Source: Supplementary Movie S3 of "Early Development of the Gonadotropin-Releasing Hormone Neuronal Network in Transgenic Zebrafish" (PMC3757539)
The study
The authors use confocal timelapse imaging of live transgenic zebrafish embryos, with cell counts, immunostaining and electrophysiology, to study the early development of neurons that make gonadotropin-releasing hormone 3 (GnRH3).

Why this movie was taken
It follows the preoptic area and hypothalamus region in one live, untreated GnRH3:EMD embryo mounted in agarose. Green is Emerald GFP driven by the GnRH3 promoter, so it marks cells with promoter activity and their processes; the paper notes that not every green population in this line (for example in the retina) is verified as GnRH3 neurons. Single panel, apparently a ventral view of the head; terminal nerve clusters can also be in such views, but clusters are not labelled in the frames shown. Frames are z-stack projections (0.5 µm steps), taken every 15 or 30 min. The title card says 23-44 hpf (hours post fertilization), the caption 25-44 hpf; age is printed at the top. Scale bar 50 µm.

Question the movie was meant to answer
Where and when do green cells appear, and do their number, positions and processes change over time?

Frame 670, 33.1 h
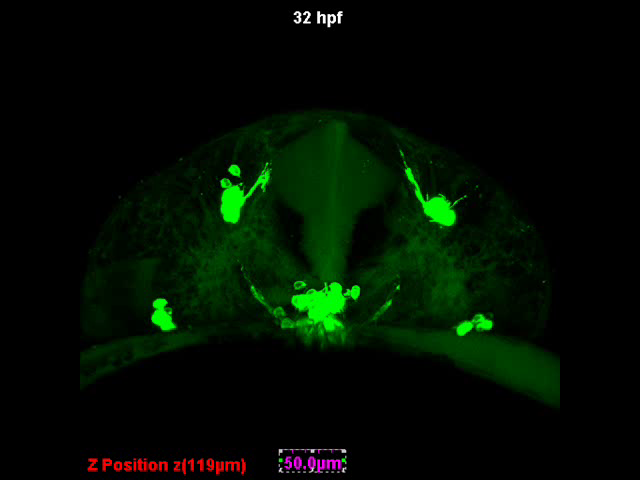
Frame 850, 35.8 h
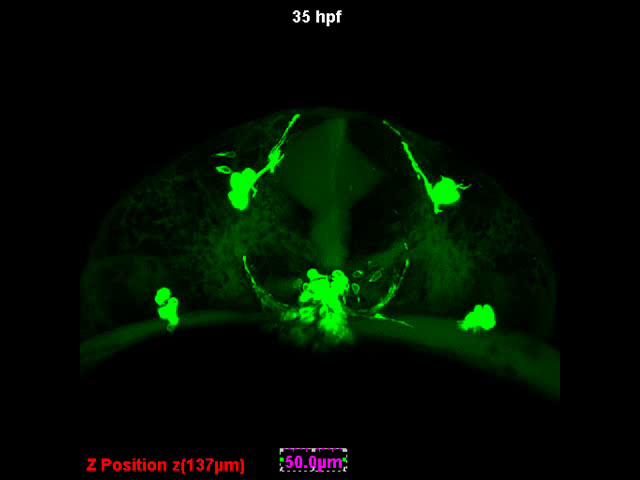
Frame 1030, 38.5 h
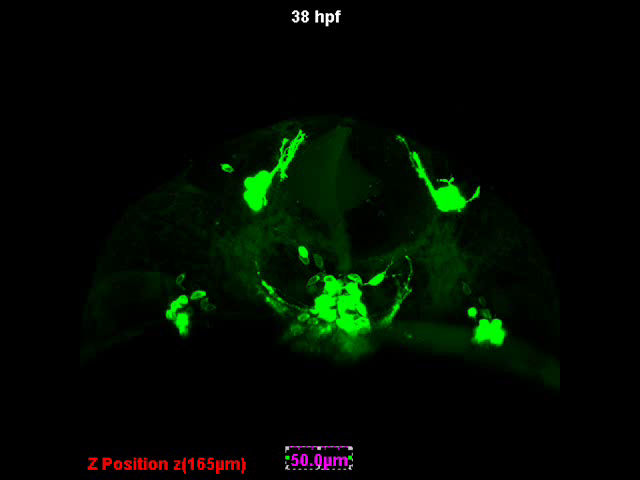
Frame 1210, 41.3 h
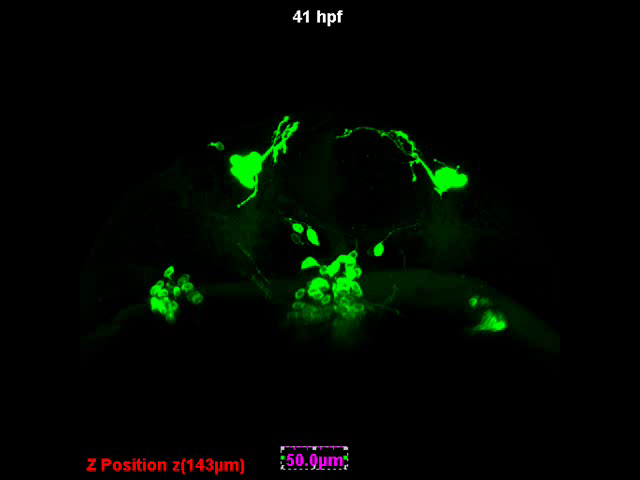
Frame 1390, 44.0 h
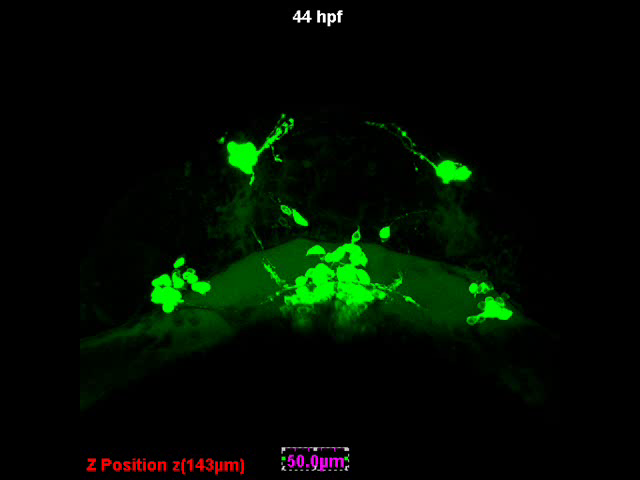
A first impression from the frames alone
One side alone pioneers to about the midline, then becomes beaded and shorter while the other side never comes to meet it. Seen: the partner reached the front of the head by 35 hpf, but stayed frayed and did not turn across. The opposite axon jumped forward between 40 and 40.5 hpf and curved to about the midline, held to about 41 hpf, then lost its far end and became a dotted line by 43-44 hpf, although the whole image is brighter at 44 hpf. Inference: a one-sided pioneer may need contact with its opposite number or with a commissural substrate, and withdraw if unmet. Beading could instead be early axon degeneration, light damage, or normal varicosities. The general brightening makes simple dimming unlikely.

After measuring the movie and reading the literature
One front nerve process reaches midline, then shortens
In one zebrafish embryo, a process from one of the two nose-associated (terminal nerve) cell clusters arched to the midline at about 40-41.5 hours and then visibly shortened, which fits the back-and-forth growth these processes show elsewhere in the same study better than a withdrawal caused by an absent partner.

What cannot be tested comes first: this is one excursion in one embryo, without raw depth data, unscanned siblings or manipulation, so neither cause nor frequency can be established.

The front "paired groups" are the terminal-nerve clusters (labelled TN in Fig 4A). The description mostly holds. A right-hand process grows medially from before 40 h; its tip reaches or slightly passes the estimated midline at 40.5-41.5 h, then its length falls from 122 to 86 px, about 27 µm, by 44 h. A second tip measure agrees. The "jump" is a product of 30-min sampling.

Plain fading does not explain it: far-end signal falls to background while the proximal process remains clear. Depth coverage is a serious concern, because hypothalamic bright area collapses about tenfold by 42.5 h. But that area recovers fully at 43.5-44 h while the right tip keeps shrinking, 110 to 99 px. Since absolute depth is unknown, this weakens the imaging rival without removing it.

The proposed cause fails on counted evidence. In Movie S2, one cluster's anterior tip pulls back and regrows three times by about 8-13 µm, nowhere near a partner. In S3 itself both sides pulled back 15-20 px at 35-38.5 h, before reaching the midline, though pose may contribute. The supposed waiting partner also shrank, 546 to 359 px in area. And the paper's contact between the two sides runs through posterior projections, so not meeting at the front is no sign of a failed commissure. One-sided beaded anterior processes are visible in Fig 1A and S4.

Beading is weak evidence of damage: beads appear in the paper's images at 30-50 hpf, boutons are reported at 50 hpf, and here they emerge as saturation drops.

Several results go against simple exploration. The S3 withdrawal is about twice as long as those in S2 and had not regrown when the movie ended; S2 is ten hours younger; and the late bilateral decline suggests a shared factor such as light exposure, depth or maturation.

Best reading: exploratory retraction (about 65%), as the source describes earlier and as neighbouring olfactory axons do at this age. What is new is one later, longer instance, visible in the movie and flanked by the Fig 4A panels but not discussed. Deciding observation: registered stacks every few minutes at 39-50 hpf in several embryos, with unscanned siblings.

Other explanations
1. Changed depth coverage or pose (about 15%). FOR: printed z value 156 µm (39.5 h), 132 (40), 137 (40.5), 143 (41), 136 (41.5), 125 (42), 124 (42.5), 134 (43), 143 (43.5), 143 (44); forebrain background falls from 34.6 (39 h) to 1.5-2 (42-43 h); hypothalamic area falls about tenfold. AGAINST: the value is 143 at 41, 43.5 and 44 h but the far end is present only at 41 h; the hypothalamus returns and the tip does not. Absolute depth is unknown and the hypothalamus may lie at another depth, so not excluded.
2. Light damage, early degeneration or local marker loss (about 15%). FOR: bilateral late decline with beads after about 20 h of scanning. AGAINST: somata and preoptic cells stay bright; beads are seen in the paper's images at 30, 40 and 50 hpf. No unscanned control.
3. Withdrawal because the partner or a commissural substrate was not met (about 3%). FOR: 1 of 1 event has an unmet partner. AGAINST: pull-backs occur far from the midline in S2 and earlier in S3; the partner shrank as well; in the paper's figures the sides contact through posterior projections. No manipulation.
4. Plain dimming below detection (about 2%). Tip signal goes to background while the proximal process remains clear.

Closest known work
NEAREST, opened: PMC3757539 (source). Same cells and line; anterior meandering reported at 24-31 hpf. Left as new: only one later and longer instance (40-44 hpf) that reaches the midline.
PMC8725463 (opened, passages): live imaging at 30-48 hpf; zebrafish olfactory sensory axons extend and retract repeatedly, sometimes the whole bulb length and back within an hour, with occasional axon fracturing. Same region, age and behaviour; different neuron class.
PMC6982252 (opened, passages): by 48 hpf GnRH3 axons from the nasal region enter the anterior and postoptic commissures; normal routes, no time-lapse of this event in the passages.
PMC4122407 (opened, passages): boutons on these processes at 50 hpf, so beads need not mean degeneration; no retraction in the passages.
PMC2278142, PMC6372587: title/abstract only.

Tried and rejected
- First tip tracker (fixed threshold, connected component) broke at thin stretches; replaced by minimal-cost tracing, whose trace at frame 973 is false and unused; checked with a third measure.
- First S2 track dropped late because a thin stretch disconnected; redone with a lower threshold and gap linking, tips overlaid and checked by eye.
- Sideways foreshortening: rejected, clusters moved apart.
- Beading as evidence of degeneration: rejected, confounded by saturation.
- Sudden jump: rejected, 30-min stills and growth before 40 h.
- Not recoverable: absolute z position. Not tested: S1.

